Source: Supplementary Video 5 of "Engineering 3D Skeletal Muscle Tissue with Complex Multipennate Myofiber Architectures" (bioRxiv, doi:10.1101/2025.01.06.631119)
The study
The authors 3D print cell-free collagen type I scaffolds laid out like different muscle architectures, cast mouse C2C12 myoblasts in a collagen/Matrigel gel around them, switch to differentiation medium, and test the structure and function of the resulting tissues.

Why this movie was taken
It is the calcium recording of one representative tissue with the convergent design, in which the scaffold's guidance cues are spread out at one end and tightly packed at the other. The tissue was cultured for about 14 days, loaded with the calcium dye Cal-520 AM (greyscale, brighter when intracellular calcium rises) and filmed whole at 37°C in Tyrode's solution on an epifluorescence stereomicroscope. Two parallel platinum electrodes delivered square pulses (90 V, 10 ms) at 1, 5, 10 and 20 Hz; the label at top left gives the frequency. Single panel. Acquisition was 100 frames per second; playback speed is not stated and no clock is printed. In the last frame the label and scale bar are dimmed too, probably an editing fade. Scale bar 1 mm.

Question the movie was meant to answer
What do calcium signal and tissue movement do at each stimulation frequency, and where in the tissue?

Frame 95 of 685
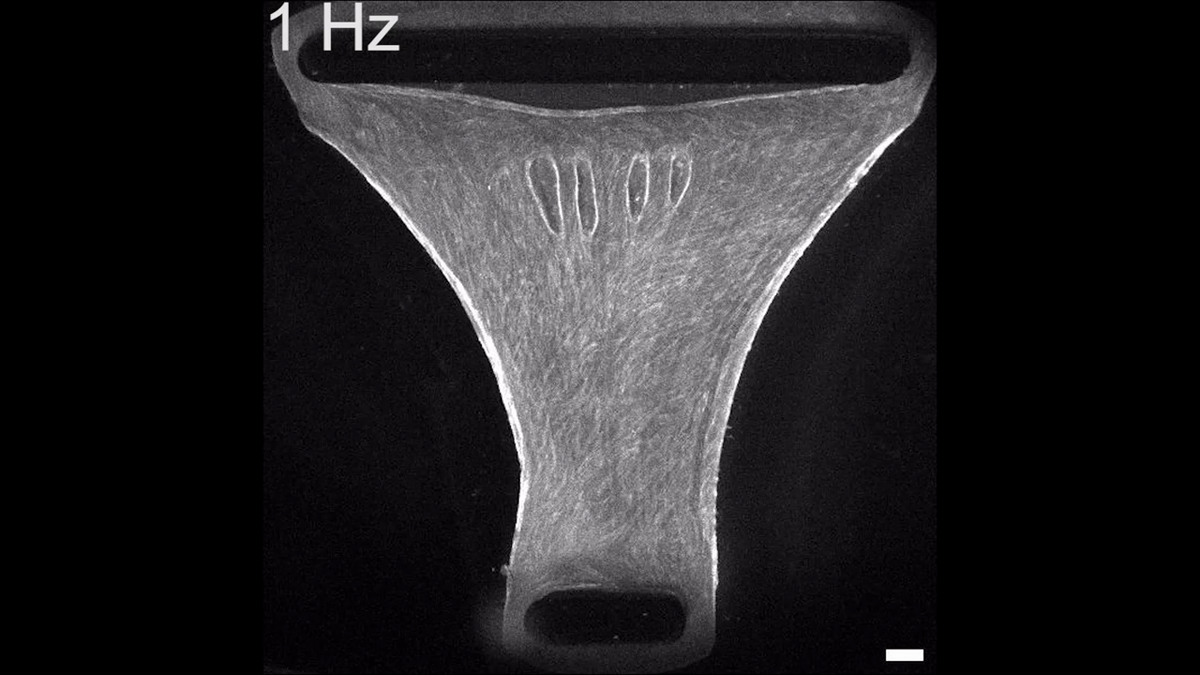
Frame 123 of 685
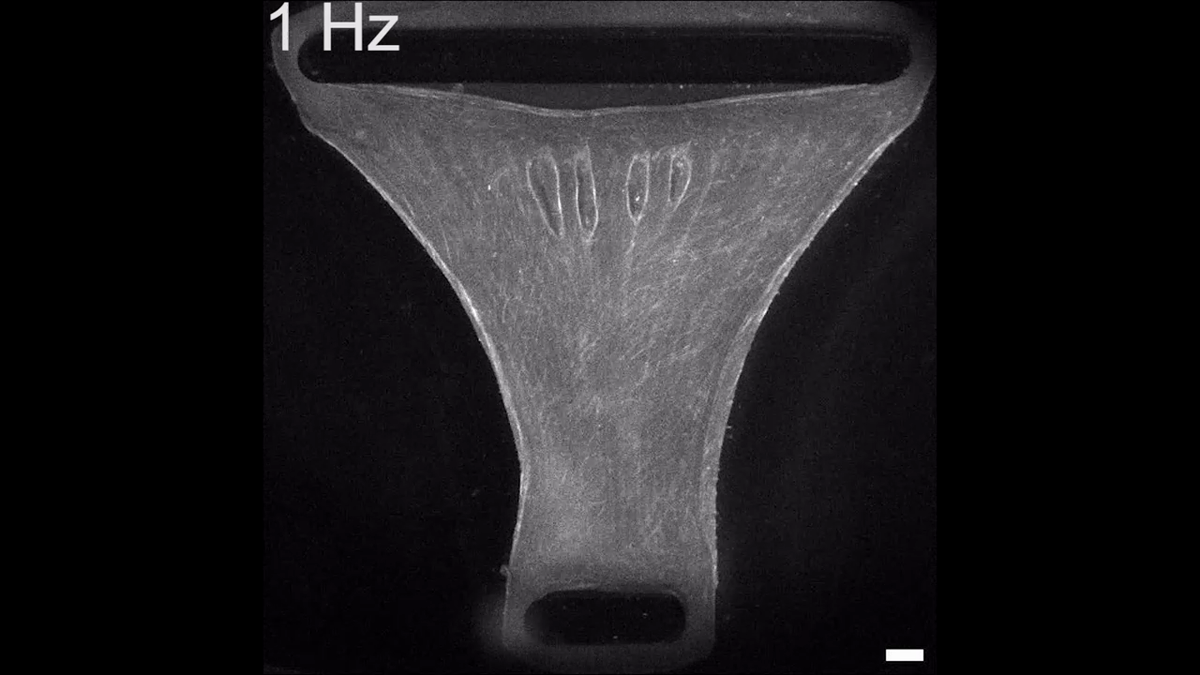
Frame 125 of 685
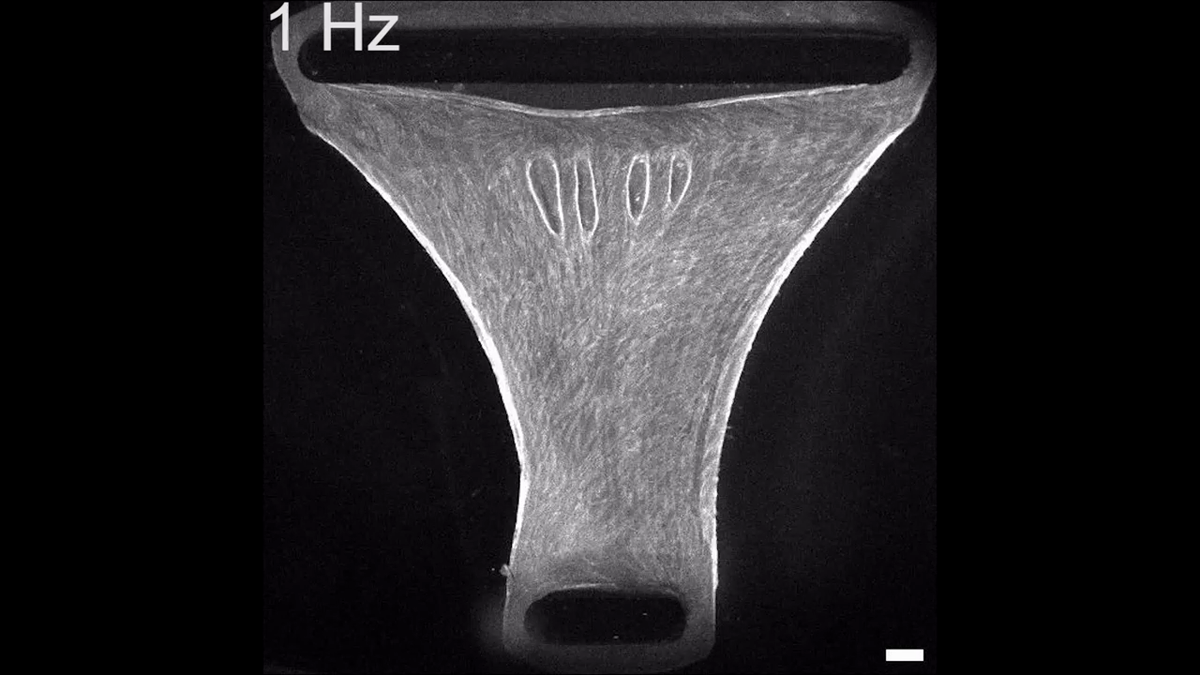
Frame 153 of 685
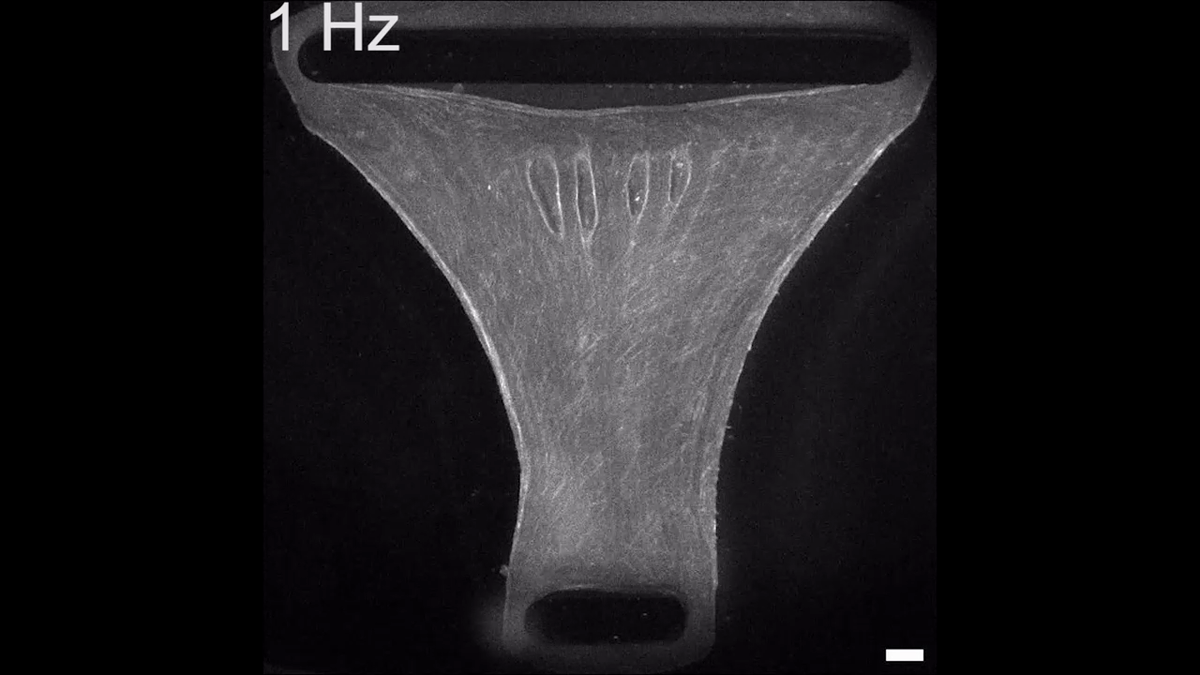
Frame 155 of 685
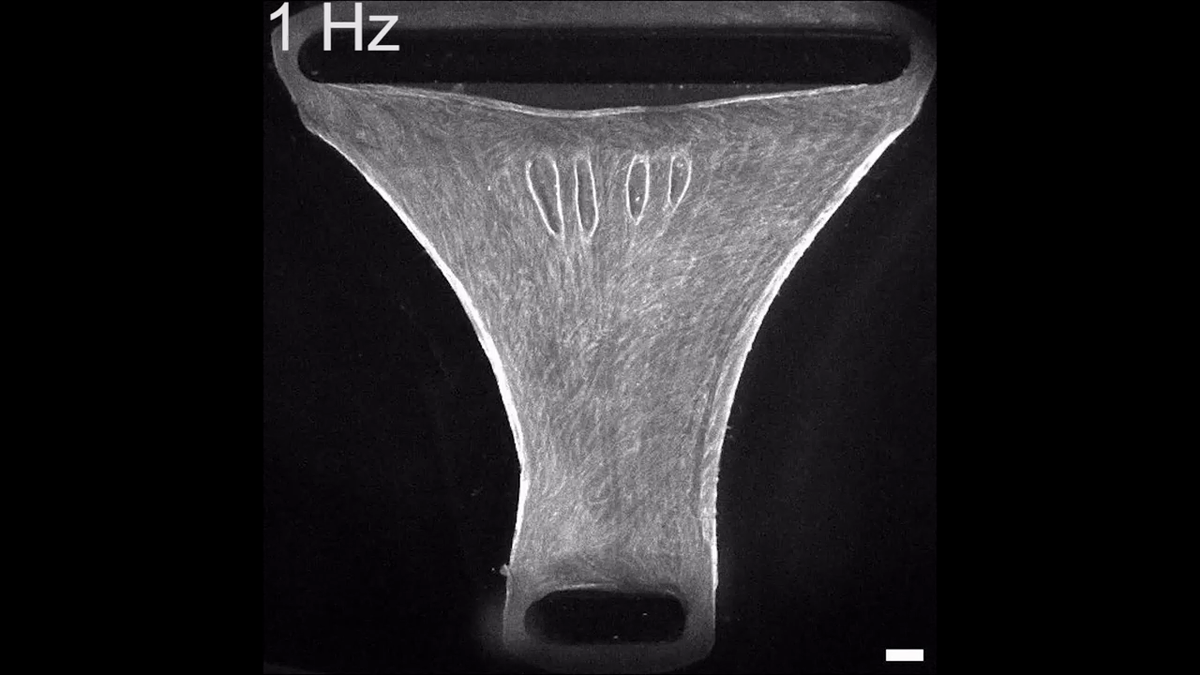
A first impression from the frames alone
A delayed second calcium rise follows each 1 Hz pulse at the same sites and delay. Seen: after each of four complete intervals, Cal-520 falls to a shared low about 14 frames after the peak. It then rises again, most at the borders and oblique flank, and partly fades before the next pulse. Established: a single skeletal myotube action potential should give one transient, and mature muscle fibres are not coupled to one another. Inference: the pulse may silence spontaneously firing myotubes together so that they recover in step. Residual gap-junction coupling, rebound excitability or stretch as the twitch relaxes could also align them. According to the summary, the overall signals of the parallel and multipennate tissues lack this rise, so it may depend on this tissue's architecture or maturity.

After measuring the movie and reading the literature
Muscle tissue fires again after each pulse
In one lab-grown muscle paced once a second, many small areas show a second, smaller calcium rise about 0.6 seconds after every pulse, mostly in places that had shown no detectable activity just before pacing; sister tissues show an earlier, weaker version that the paper plots but does not discuss.

What could not be tested comes first: there is no voltage, stimulus log, blocker or replicate, so the cause is unknown. All convergent counts come from one tissue.

The second rise is real. After each 1 Hz pulse the Cal-520 signal falls for about 0.45 s, to 105 grey levels, climbs to 110 by about 0.65 s, then partly fades, in 4 of 4 complete cycles and a fifth corrected for fading. It is not lamp flicker: it is patchy, strongest on the borders and oblique flank, recurs at the same sites (r 0.54-0.86), and leaves the left background flat. At the best single spots, chosen for a large rise, it is a smaller copy of the paced transient. In 528 of 1653 blocks it exceeds 30% of the pulse in every cycle.

The first reader's account needs correcting twice. First, the event is not unique: 4 of 4 other movies show a weaker, earlier version, only a shoulder in bipennate. The authors' Fig. S1D-F plots it and Fig. 5J has a force shoulder; neither is discussed in the results text. Second, the pulse was proposed to reset myotubes already firing. That fits the other movies: most blocks that refire in every cycle were already active before pacing (11 of 16, 7 of 12, 3 of 3, 72 of 118). In convergent only 25 of 464 were, 5.4% against 4.8% of all blocks. The level before pacing (96) also lies below the trough (105).

My first supporting argument, that this tissue is plainly quieter than the others, failed. Magnification differs between movies; with blocks matched in millimetres the gap shrinks, and at 0.15 mm it vanishes. I withdraw it.

The best reading, an inference, is that each pulse leaves some immature myotubes able to fire again, all timed from the same pulse. Coupling is not required: site latencies scatter over several frames, and jitter within a site is only modestly below shuffled (2.6 against 3.2 frames). The authors infer little coupling. A second movement appears in only 3 of 4 cycles and is subpixel. Stretch on relaxation, a weak extra stimulus, or slow pacemakers missed in about 0.4 s of scored baseline remain possible. The later timing cannot be assigned to architecture.

The nearest known result is the preprint's own Fig. S1. Opened papers on C2C12 and human engineered muscle report paced and spontaneous transients, but no site-locked second transient in the passages read. What is left as new is modest: a later, broader rise at sites not detectably active beforehand. Single pulses from long rest with a stimulus log, then tetrodotoxin and a contraction blocker, would decide it.

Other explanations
1) The pulse silences ongoing spontaneous firing and resets it in step (first reader's lead idea): supported in the other four movies, where most repeat sites were already active; in convergent only 25 of 464 were. The short baseline keeps it alive: 20%.
2) Stretch as the twitch relaxes: the rise begins as relaxation flattens; not testable without a contraction blocker. 8%.
3) Gap-junction coupling or a spreading wave: onset is scattered over sites; coupling was not tested here and wave propagation was not mapped. 6%.
4) Motion, focus, lamp or a hidden stimulus: patchy at fixed sites, background flat, scattered onset unlike the >99% single-sample pulse. A weak extra stimulus cannot be excluded without the log. 4%.
5) Slow IP3-type calcium signal: individual transients are too rapid. 2%.

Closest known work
Nearest: the source preprint (10.1101/2025.01.06.631119, opened): same cells, dye and pulses; Fig. S1D-E plots a repeated secondary bump, uncommented. It differs in being earlier and in other architectures. Left as new: the later, broader rise in convergent at sites without detected pre-pulse activity.
PMC3534077 (opened, passages): C2C12 at 1 Hz; a few myotubes contract spontaneously, calcium follows pulses; no second transient in the passages read.
PMC4337710 and PMC5760720 (opened, passages): engineered human muscle with spontaneous and 1 Hz evoked calcium transients; no time-locked second transient in the passages read.
PMC5593883 (opened, term search): optogenetic C2C12 transients; nothing relevant found.
PMC11461784, PMC10604815 (abstract openings only): myotonia and after-contractions from hyperexcitable muscle, a related class in disease.
PMC7870689, PMC4827232 (abstract openings only): slow calcium transients after electrical stimulation.

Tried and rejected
Border-width tracking: apparent width rises with brightness, so dropped as a motion measure. Frozen or looped baseline: rejected; pre-pulse frames differ pairwise by 11.3-11.9 grey levels rms. The drop in background noise over the first cycles is probably codec; other3 shows it too, others less. Fade as the cause: complete cycles lie at constant scale-bar brightness. Claim that parallel and multipennate lack the rise: rejected.
WITHDRAWN: that convergent is plainly quieter than the other tissues before pacing (1.1% against 4.5-10.5%). Magnification differs (36 against 62-100 px per mm); with size-matched blocks the gap shrinks to 1.1% against 2.2-6.9% at 0.27 mm and vanishes at 0.15 mm. The within-tissue enrichment test replaces it. Ten literature searches found no direct precedent.

